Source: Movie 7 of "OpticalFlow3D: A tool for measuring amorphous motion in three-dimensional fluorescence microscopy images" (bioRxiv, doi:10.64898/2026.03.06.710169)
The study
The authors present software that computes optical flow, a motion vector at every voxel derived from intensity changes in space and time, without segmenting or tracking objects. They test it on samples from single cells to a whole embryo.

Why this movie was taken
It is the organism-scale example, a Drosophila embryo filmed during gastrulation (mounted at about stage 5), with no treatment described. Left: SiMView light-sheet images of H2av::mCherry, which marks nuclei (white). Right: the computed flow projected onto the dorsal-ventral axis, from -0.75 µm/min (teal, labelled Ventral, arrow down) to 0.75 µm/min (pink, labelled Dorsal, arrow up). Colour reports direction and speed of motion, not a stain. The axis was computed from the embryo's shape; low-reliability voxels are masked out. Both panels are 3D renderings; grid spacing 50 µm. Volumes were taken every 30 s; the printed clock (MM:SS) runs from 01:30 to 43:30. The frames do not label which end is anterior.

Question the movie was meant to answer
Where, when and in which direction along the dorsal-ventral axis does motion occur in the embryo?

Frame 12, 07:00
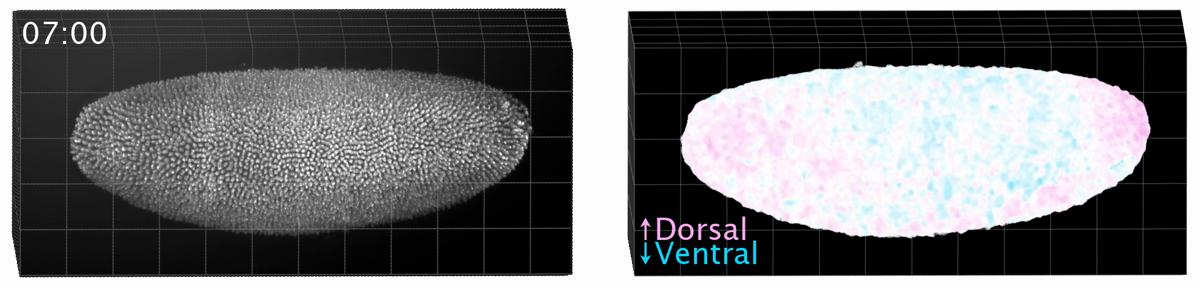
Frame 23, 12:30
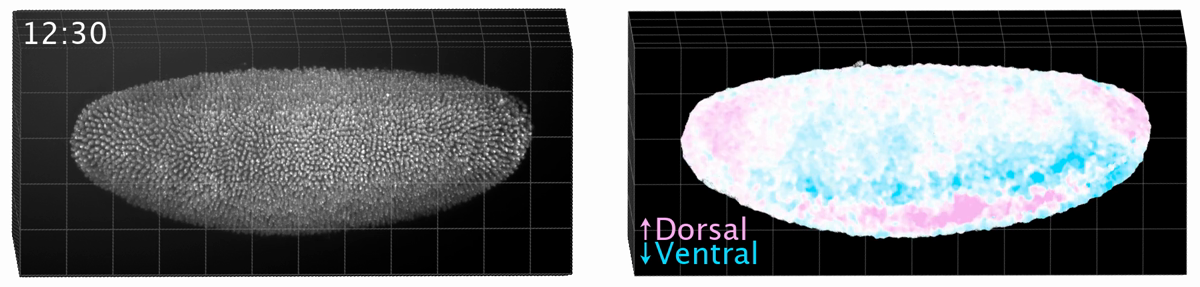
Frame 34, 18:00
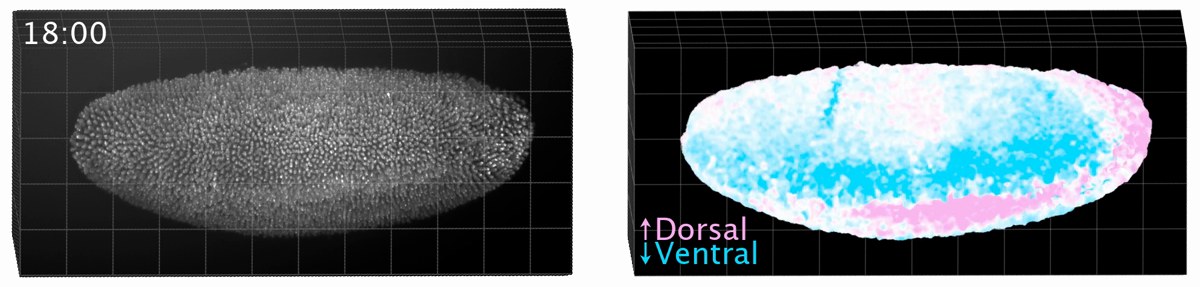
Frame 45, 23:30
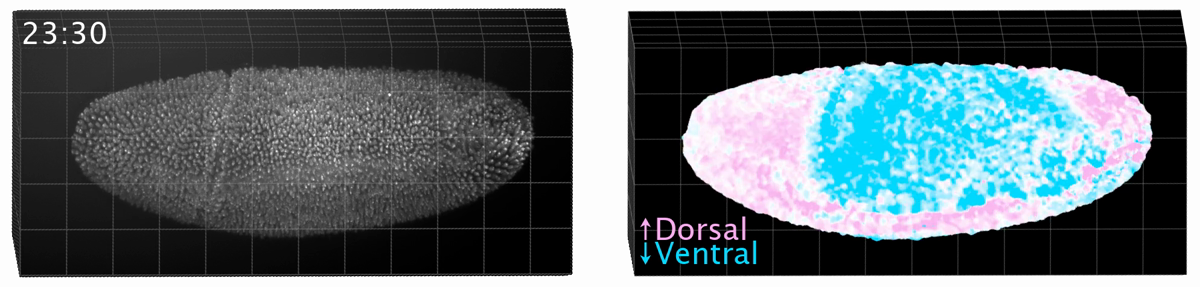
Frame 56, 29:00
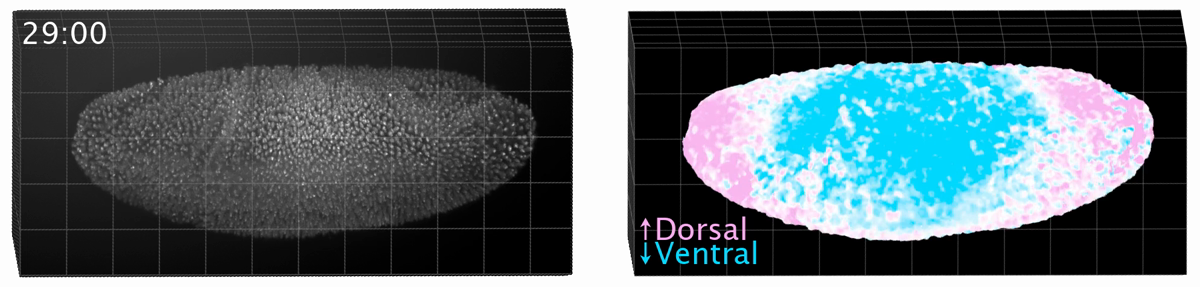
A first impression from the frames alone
Ventral motion spans head and trunk until the cleft opens, then the head uncouples and moves oppositely. Seen: from about 17:00 to 20:30 the head and trunk flank both move ventrally. Once the cleft runs down the flank (about 21:30), the trunk stream ends sharply at it, and by 23:00-24:00 the head moves dorsally although trunk nuclei are near peak speed. Inference: the opening furrow may absorb or block trunk strain, so coupling falls as the fold deepens. From other work, the furrow has been proposed to buffer mechanical stress between head and trunk. What is notable here is the order of coupling, cleft opening and reversal in one embryo. Both sides could instead respond independently to different forces.

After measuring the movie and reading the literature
Fly head reverses as trunk flow speeds up
In one fly embryo the side of the head first drifts towards the belly with the trunk and then turns towards the back; the movie's sharp colour edge between them is really a wider speed gradient, and one embryo cannot show whether the head-trunk fold causes the split.

This is one flank of one embryo. The test that the reader's mechanism needs, the same measurement in embryos without a cephalic furrow, cannot be run with these files, and Movies 8 and 9 show the same embryo.

During gastrulation the flank is drawn to the belly as the mesoderm folds in; then the germ band extends. The reader saw head and trunk move ventrally, a cleft open, and the head turn dorsally, and suggested that the furrow uncoupled them.

The order is real. Tracking nuclei in the raw panel, the anterior head moves ventrally at 15 of 15 positions at 20:00 and at 0 of 15 at 25:30, when 13 of 15 go dorsally and anteriorly; the trunk goes ventrally at 16 of 16 both times. Trunk speed rises from 0.4 to 5 um/min between 19:30 and 24:00 as head velocity passes through zero at about 22:30. Decoded colours agree in sign and order. The outline hardly moves. The cleft is visible from 19:30-20:30.

The sharp edge is mostly a display effect. Colours saturate at 0.75 um/min. A synthetic step is recovered as a step in 3 of 3 bands, but in the embryo only 5 of 21 profiles have over half of the change in the cleft zone, one of them corrupted. Against my reading, the gradient per unit length is steeper at the cleft than in the trunk in 13 of 20 usable profiles, so the furrow may well matter locally. The colour edge later moves into the head in 3 of 4 row bands at 28:30. Head and trunk velocities are opposed after opening (r=-0.90, nine trending points), which neither shows nor rules out mechanical uncoupling.

The main explanation is inferred: the ventral-furrow flow gives way to the germ-band flow with anterior vortices described by Streichan et al.. At 25:30 the head arrows and trunk arrows trace such a circulation, although posterior motion of the dorsal head was partly present before (7 of 12 positions). I give it 60% as the main driver. A furrow contribution is compatible: Dey et al. report flanking flows and an uninterrupted field in eve mutants at onset, and Dicko et al. model a barrier.

The source plots the opposed state in Fig. 6B without discussing the head's reversal in the passages found. What remains new is only the minute-scale order in one embryo. I rate it ordinary, with a useful caution about clipped colour maps.

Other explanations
1) Furrow as sink or barrier (reader's idea). FOR: cleft precedes reversal (1 of 1 embryo); gradient per length steeper at the cleft in 13 of 20 usable profiles; eve1-KO embryos have one uninterrupted flow field at gastrulation onset (Dey et al.); Dicko et al. simulate the furrow as a barrier. AGAINST the strong form: more than half of the change falls in the cleft zone in only 5 of 21 profiles; the colour edge leaves the furrow by 28:30 in 3 of 4 bands; head and trunk become opposed, not independent (r=-0.90 for 21-25 min, n=9; 0.21 for 17-21, n=9; -0.42 for 11.5-17, n=12; trending series, descriptive only), and correlation does not measure coupling. About 55% that it contributes (may be true together with the main explanation); about 10% that cleft depth alone sets the loss of coupling. Decisive test, furrow-less embryos, cannot be run.
2) Head expansion by mitotic domains. FOR: Dey et al.. AGAINST: by eye, mitotic figures appear at about 25:30-28:30, after the reversal; not counted. About 10%.
3) Display artefact: not for the reversal (seen in raw nuclei); largely for the sharpness of the edge.
4) Roll or pitch of the embryo: outline nearly fixed, head and trunk differ by about 6 um/min. Under 3%.

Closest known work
NEAREST: PMC12527943 (Dey et al. 2025), opened. Same: opposed regional flows flanking the cephalic furrow, furrow as a sink, uninterrupted flow field in eve1-KO at onset. Differs: the passages read describe posteriorward head flow, not the dorsal turn of the lateral head. Its Fig. 2j image was not viewed.
PMC5843464 (Streichan et al. 2018), opened. Same: ventral-furrow flow, then germ-band flow with two anterior vortices. Differs: not aligned to furrow depth; figure image not viewed.
PMC5386319 (Dicko et al. 2017), opened. Same: furrow as barrier in simulation. Differs: no time order or reversal; describes much reduced head flow.
PMC12527948 (Vellutini et al. 2025), opened. Same: stress buffering. Differs: strain magnitude, no DV direction.
PMC4846315 (Rauzi et al. 2015), opened. Same: ventral shift of lateral cells, retained in bnt embryos without the furrow. Differs: central region only.
PMC13060839 (2026 preprint), opened: speed of 8 um/min, plausibility check only.
LEFT AS NEW: only the minute-scale order of cleft, reversal and edge position in one embryo.

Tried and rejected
Drift or pitch: rejected. First tracking kept grid lines; repeated with the grid masked. The +7.6 value at x=302 (r undefined) is a masking artefact. The first synthetic control was a warped copy of one frame, so too easy; redone on a real frame pair with the masked pipeline. My earlier wording that the fold shows no sign of separating the two sides was too strong and is withdrawn, because 13 of 20 profiles are steeper per length at the cleft. Automatic cleft finding failed in upper rows. Pole and near-furrow tracking after about 22-24 min is low quality. Head AP velocity is inconsistent after 29:00. Tracked and colour values differ next to the furrow: about 0 against +0.27 um/min at 22:30, x=174, unexplained.

